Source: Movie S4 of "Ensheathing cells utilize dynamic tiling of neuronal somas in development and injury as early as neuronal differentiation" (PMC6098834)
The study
The authors use time-lapse confocal imaging, photoconversion and laser lesions in living, anaesthetised zebrafish to study the cells that ensheath the cell bodies of DRG sensory neurons, in development and after injury.

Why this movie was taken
It is the injured case of an axon lesion experiment; a neighbouring ganglion with an uncut nerve is the control, in a separate movie. A laser made an 8 µm cut in the peripheral axon about 100 µm from the ganglion at 72 hours post fertilization. The fish is Tg(sox10:eos); Eos marks sox10-lineage cells, here both the DRG neuron and its ensheathing cells. Single greyscale panel; the imaged ganglion is the tall spindle-shaped group near the centre. The red arrowhead is the authors' mark for one ensheathing cell. One frame every 5 min, clock printed from 0 to 395 min, excerpted from a 24 h recording. No scale bar or orientation label is printed.

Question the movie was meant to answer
What, if anything, do the ensheathing cells around the neuron's cell body do after its distal axon is cut, and when?

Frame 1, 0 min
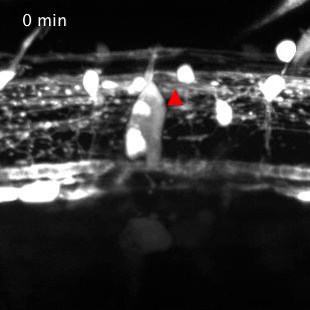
The dorsal root ganglion (DRG) relays touch and other body sensations. Each sensory neuron sends a central axon into the spinal cord and a peripheral axon out to the body, while neural-crest-derived glia wrap its cell body. From other work, such satellite glia buffer the neuron's surroundings and, in mammals, react to nerve injury. The experiment asks whether a cut about 100 µm away is felt back at the soma by its wrapping cells, which the laser did not touch. Any response would need a signal relayed along the axon, from the neuron to its glia, or through the surrounding tissue.

At 0 min the ganglion looks intact: a smooth spindle, with a narrow process running from its upper tip to a longitudinal tract, probably the central projection, and no swelling or fragmentation. Its broad, moderately Eos-bright body is probably mostly neuronal soma, and the very bright compact bodies and cap against it are probably ensheathing cells. Because Eos labels both types, position and shape must separate them; the arrowhead sits beside the ganglion's upper shoulder. Bright cells with fine processes nearby are probably spinal oligodendrocyte-lineage cells, also sox10-positive. The cut itself is not identifiable here, so this frame serves as the baseline for the wrapping cells.

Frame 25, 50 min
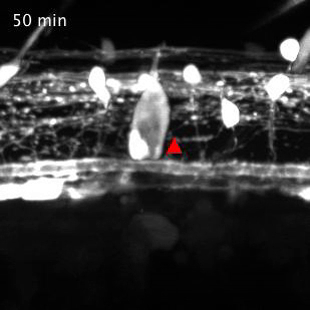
The ensheathing cell appears to be spreading along the neuronal soma toward the ganglion's lower, probably peripheral, pole. A dim Eos strip already runs the length of this flank at 0 min; it brightens as the authors' mark moves down it, first along the upper and middle flank and only at about 30–45 min near the base. By 50 min a brighter rim borders a dimmer interior, probably glial cytoplasm around the neuron. Some of what I first read as soma is therefore probably ensheathing cell.

The upper of the two compact bright bodies on the opposite flank is distinct at 20 min and diffuse by 25 min; that cell probably flattened, or moved out of focus. The lower one stays compact, but from about 40 min its body slides toward the base, so it is not idle either. The ganglion broadens without fragmenting, which argues against dying cells.

Actin-driven protrusion could cover this distance. A fast calcium or electrical signal, or axonal transport, could carry news of the cut this quickly. In the separate movie of the uncut neighbour, the wrapping cells hold their outlines over the same 50 min, which favours a response to the cut, though one control ganglion cannot exclude ordinary wrapping.

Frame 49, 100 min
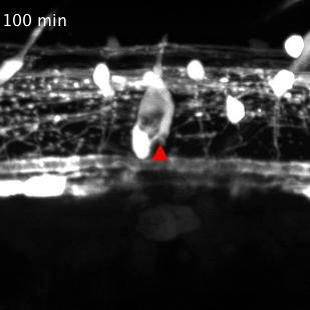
The wrapping around the soma is opening: its cover thins, then its edge at the lower, probably peripheral, pole pulls back. Until about 60 min the compact ensheathing cell still lengthens toward the base, and a strand joins it to the flank rim, leaving a notch beneath. Between 60 and 90 min the interior beside the rim loses about half its Eos signal while the rim stays bright. A glial sheet over the soma has therefore probably thinned or withdrawn, since bleaching would dim both. By 80 min the notch is ringed into a small round void. Its lower wall thins by 95 min and is gone at 100 min, when the rim ends higher, hooked inward beneath the soma. This weakens my earlier reading of one-way spreading.

The void could be a gap between cells or a large vacuole; Eos cannot distinguish them. Cytoskeletal contraction and loosened adhesion probably drive the withdrawal. Neighbouring tissue does not change more than before during these steps, so a field-wide focal shift is unlikely to explain them, and the compact cell and central projection persist, so the ganglion is not collapsing. The uncut neighbour shows nothing comparable over the same minutes, which makes a response to the cut likely but, with one control, not certain.

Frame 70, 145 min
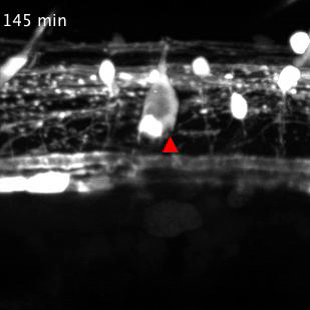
The compact ensheathing cell now pulls up and across beneath the neuronal soma, so both wrapping cells are withdrawing from the base. From 100 to 135 min its lower end creeps upward while the body broadens inward, and at 130 min its outline is lobed. Between 140 and 145 min, within one five-minute interval, the lower end snaps up, leaving a squat body across the ganglion's base with fine strands trailing below. These resemble retraction fibres, as when actomyosin contraction pulls a cell's rear off its adhesions. The surrounding tissue barely changes in that step, so drift or a field-wide focal shift cannot easily explain it. Rounding before division is another possibility, but no division is visible.

The basal void has not healed: with its lower wall gone, that space now lies open below the shortened, ragged flank edge, so it was a transient gap between cells rather than a lasting opening in the wrap. The interior over the soma regains much of its Eos signal by 120–130 min, so a thin sheet has probably covered it again. The soma-like oval and central projection persist, so the wrapping cells reshape around an apparently intact neuron. The uncut neighbour's wrapping cells make no such move over this interval, which favours a delayed injury signal over developmental rearrangement.

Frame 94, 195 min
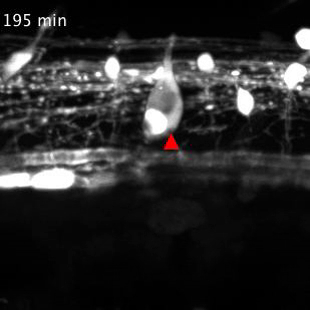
The ensheathing cells are settling and restoring a closed base around the soma, so the withdrawal I described was temporary. The marked flank edge, ragged at 145 min, smooths and meets the compact cell by about 160 min, then stays as a broad rim. The compact cell re-spreads against the soma by about 155 min. At its outer lower corner, where a fine strand was left by the retraction, a thin process persists and carries a bright knob by 170–175 min. It reaches no farther than the earlier strand, so it is probably a retraction fibre being refilled rather than a new outgrowth. By 195 min a dimmer sheet fills part of that corner, probably by actin-driven protrusion. The cell has not divided, which weakens my mitotic-rounding alternative.

The dim oval is now sharper, off-centre, and its surround runs smoothly into the central projection. It could be the neuron's nucleus, so part of the "glial rim" may be neuronal cytoplasm; Eos cannot separate them. The neuron shows no swelling or fragmentation. From about 155 min the ganglion changes no faster than the tissue around it, so the vigorous phase of remodelling has passed.

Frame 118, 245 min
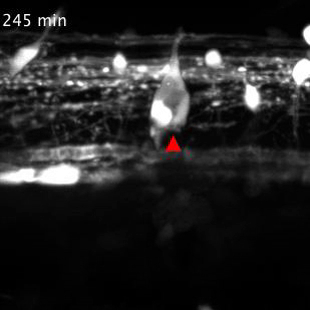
The ganglion now sends a process from its base toward the tract below, while the wrapping around the soma stays in place. The dim sheet at the compact ensheathing cell's outer lower corner thins to a short prong by 210 min, refills, then lengthens from about 225 min into a tapered tail that almost reaches the tract at 245 min. The bright cell body does not follow it: at 205–215 min the cell pushes a lobe along the soma toward the central pole, and the body then shifts that way, opposite to the tail. The tail therefore looks like a separate protrusion, probably actin-driven, rather than migration. It could be glia extending along the peripheral axon. Because Eos also labels the neuron, it could instead be the axon's proximal segment.

Nearer the arrowhead, the base sprouts a brief hooked projection at 235 min and is ragged again by 245 min, so the closed base I described at 195 min was not a stable repair. The oval and central projection persist, with no sign of neuronal death. These changes are slower and smaller than the retractions at 95–145 min, and only the tail and lobe stand out clearly.

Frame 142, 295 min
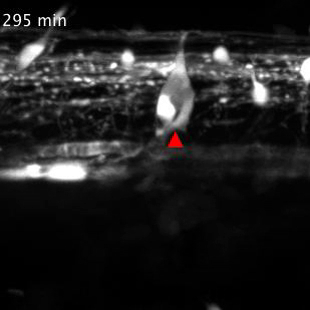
The wrapping around the soma is separating along one seam: the compact ensheathing cell and the flank band, broadly joined at 245 min, part company. A faint dark seam shows by about 255 min, and by 260–265 min it is a clear cleft beneath the compact cell, with the band resolved as a continuous arm passing below it to its outer lower corner. By 295 min the cleft reaches up between the two, while the compact cell shortens and narrows slightly. Contraction and loosened adhesion could open such a cleft, though a focal shift could also expose it, since the field is slowly dimming.

The tail toward the tract holds until about 280 min, then fades and shortens to a small knob by 295 min, so it was another transient extension rather than a stable new process, if it stayed in focus. The arm is probably the marked glial cell reaching under the soma, but its smooth taper could also be the neuron's proximal peripheral axon.

The oval and central projection persist. Nearly five hours into the recording the wrapping cells are still rearranging, but gradually: overall the ganglion now changes no faster than its surroundings, unlike at 95–145 min.

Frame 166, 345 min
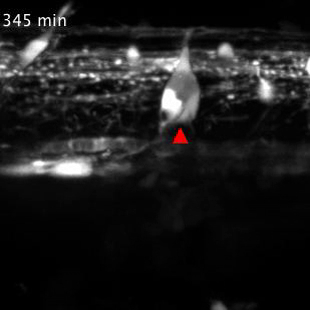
The ensheathing cells are closing the seam that opened between them, mainly because the compact cell spreads inward again. It is a smooth oval at 295–300 min, then pushes a blunt lobe toward the flank band from about 310 min. By 345 min its inner edge is stepped and notched, and the upper cleft has shrunk to a thin line along the arm beneath it. Its body stays against the soma, so this is probably local actin-driven protrusion with renewed contact, rather than migration. Eos cannot show whether the membranes actually adhere.

Closure is incomplete: a small dark pocket persists beneath the compact cell, bordered by a thin outer strand and the arm. The knob at that corner dims into a faint strand, with no lasting tail toward the tract.

The soma-like oval and central projection remain intact. Nearly six hours into the recording the glia still alternate between separating and spreading, but in small local steps. The uncut neighbour's cells show no such lobe or cleft over these minutes, so this may be a mild tail of the injury response, though slow drift and dimming make such fine changes less certain.

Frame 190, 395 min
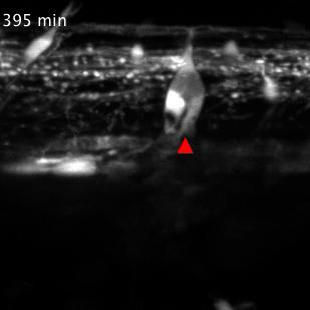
The marked ensheathing cell extends slightly toward the peripheral pole at the end. Its flank band stays short until about 380 min, then lengthens modestly by 395 min into a dim, tapered end; the arrowhead had covered part of this spot, so the advance may look larger than it is. The ganglion itself hardly shifts meanwhile, so this is probably actin-driven growth at the base rather than drift.

The compact cell does the opposite. The notched lobe it had pushed inward draws in, leaving a smoother oval, while the pocket beneath it enlarges from about 350 min into a rimmed loop closed by a basal knob. From that knob a thin, faint strand runs toward the tract at about 355–360 min, then blurs. A dark seam also reopens beside the flank band, so the closure I described at 345 min was temporary. The loop could be an intercellular gap or a large vacuole; Eos marks no membrane that would settle it.

The neuron still shows no swelling or fragmentation. At the end of this excerpt, over six hours into the recording, the glia still change shape locally but slowly, at no more than the pace of change in the surrounding tissue; this is persistent low-level remodelling, not a continued vigorous response.

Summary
A DRG sensory neuron's soma lies between its central and peripheral axons, and neural-crest-derived ensheathing cells wrap it. At 0 min the ganglion is a smooth spindle with compact, Eos-bright cells against it. By 50 min the marked cell appears to have spread along the flank, and one compact body has become diffuse (20–25 min). From 60 to 90 min the signal over the soma falls by half while the rim stays bright, and at 80–100 min a basal void is ringed and then opens outward as the edge at the probable peripheral pole pulls back. The remaining compact cell creeps upward and snaps up at 140–145 min, leaving fine strands. The base re-closes by about 160–195 min and the ganglion calms. Smaller, slower changes follow: a tail toward the tract (225–280 min), a cleft (from about 255–265 min) that partly closes by 345 min, then an enlarging pocket and a modest extension of the flank band by 395 min. Actin-driven protrusion, contraction and changing adhesion probably drive these changes. The central projection persists, and no swelling or fragmentation of the neuron is visible.

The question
After the distal cut the ensheathing cells become motile at the soma, spreading, uncovering, retracting and re-covering it; none visibly divides or fragments. The response is strongest from about 75 to 150 min. In that period the ganglion changes about three times as much per frame as the tissue around it, with the sharpest steps at 80, 95–110 and 145 min (compare 75, 100 and 145). Before 50 min it is only modestly above its surroundings, and after about 155 min it is level with them, so later events are real but small and slow. The uncut neighbour, in its own movie, stays near or below its surroundings throughout, apart from a brief change at 230–235 min, and its wrapping cells largely keep their outlines. This supports a response to the cut, though it is one control ganglion with a different layout. The lesion is not identifiable, there is no pre-cut sequence, and neuron and glia share Eos. The signal that reaches the glia is not shown, and progressive dimming and slow drift limit fine late edges.

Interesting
1. Remodelling concentrates at the probable peripheral pole, while the central pole looks stable. This could mean a local signal arriving along the cut axon, or looser wrapping there. The bright cells beside the uncut ganglion's lower pole largely hold their outlines, which weakens the second idea. Moderately sure of the pattern, unsure of the cause. Test: cut the central axon instead and map glial edge movement with separate neuron and glia labels.

2. A rimmed pocket forms beneath the compact cell and enlarges from about 350 min. It could be an intercellular gap, a large vacuole or a phagosome containing unlabelled material. Sure it appears, unsure what it is. Test: membrane and lysosome markers, then electron microscopy.

3. The Eos signal over the soma halves by 90 min and recovers by 120–130 min while the flank rim stays bright. The neuron may be briefly uncovered, perhaps exposing it to outside signals, or the cells may have shifted in depth. Fairly sure of the dip, unsure of its meaning. Test: a glia-only membrane label with full stacks. The off-centre dim oval seen later is weaker evidence of injury: the uncut ganglion also has an off-centre dim region, and the axotomy-induced nuclear shift described in frog spinal motor neurons was studied over days (PMC1079867).

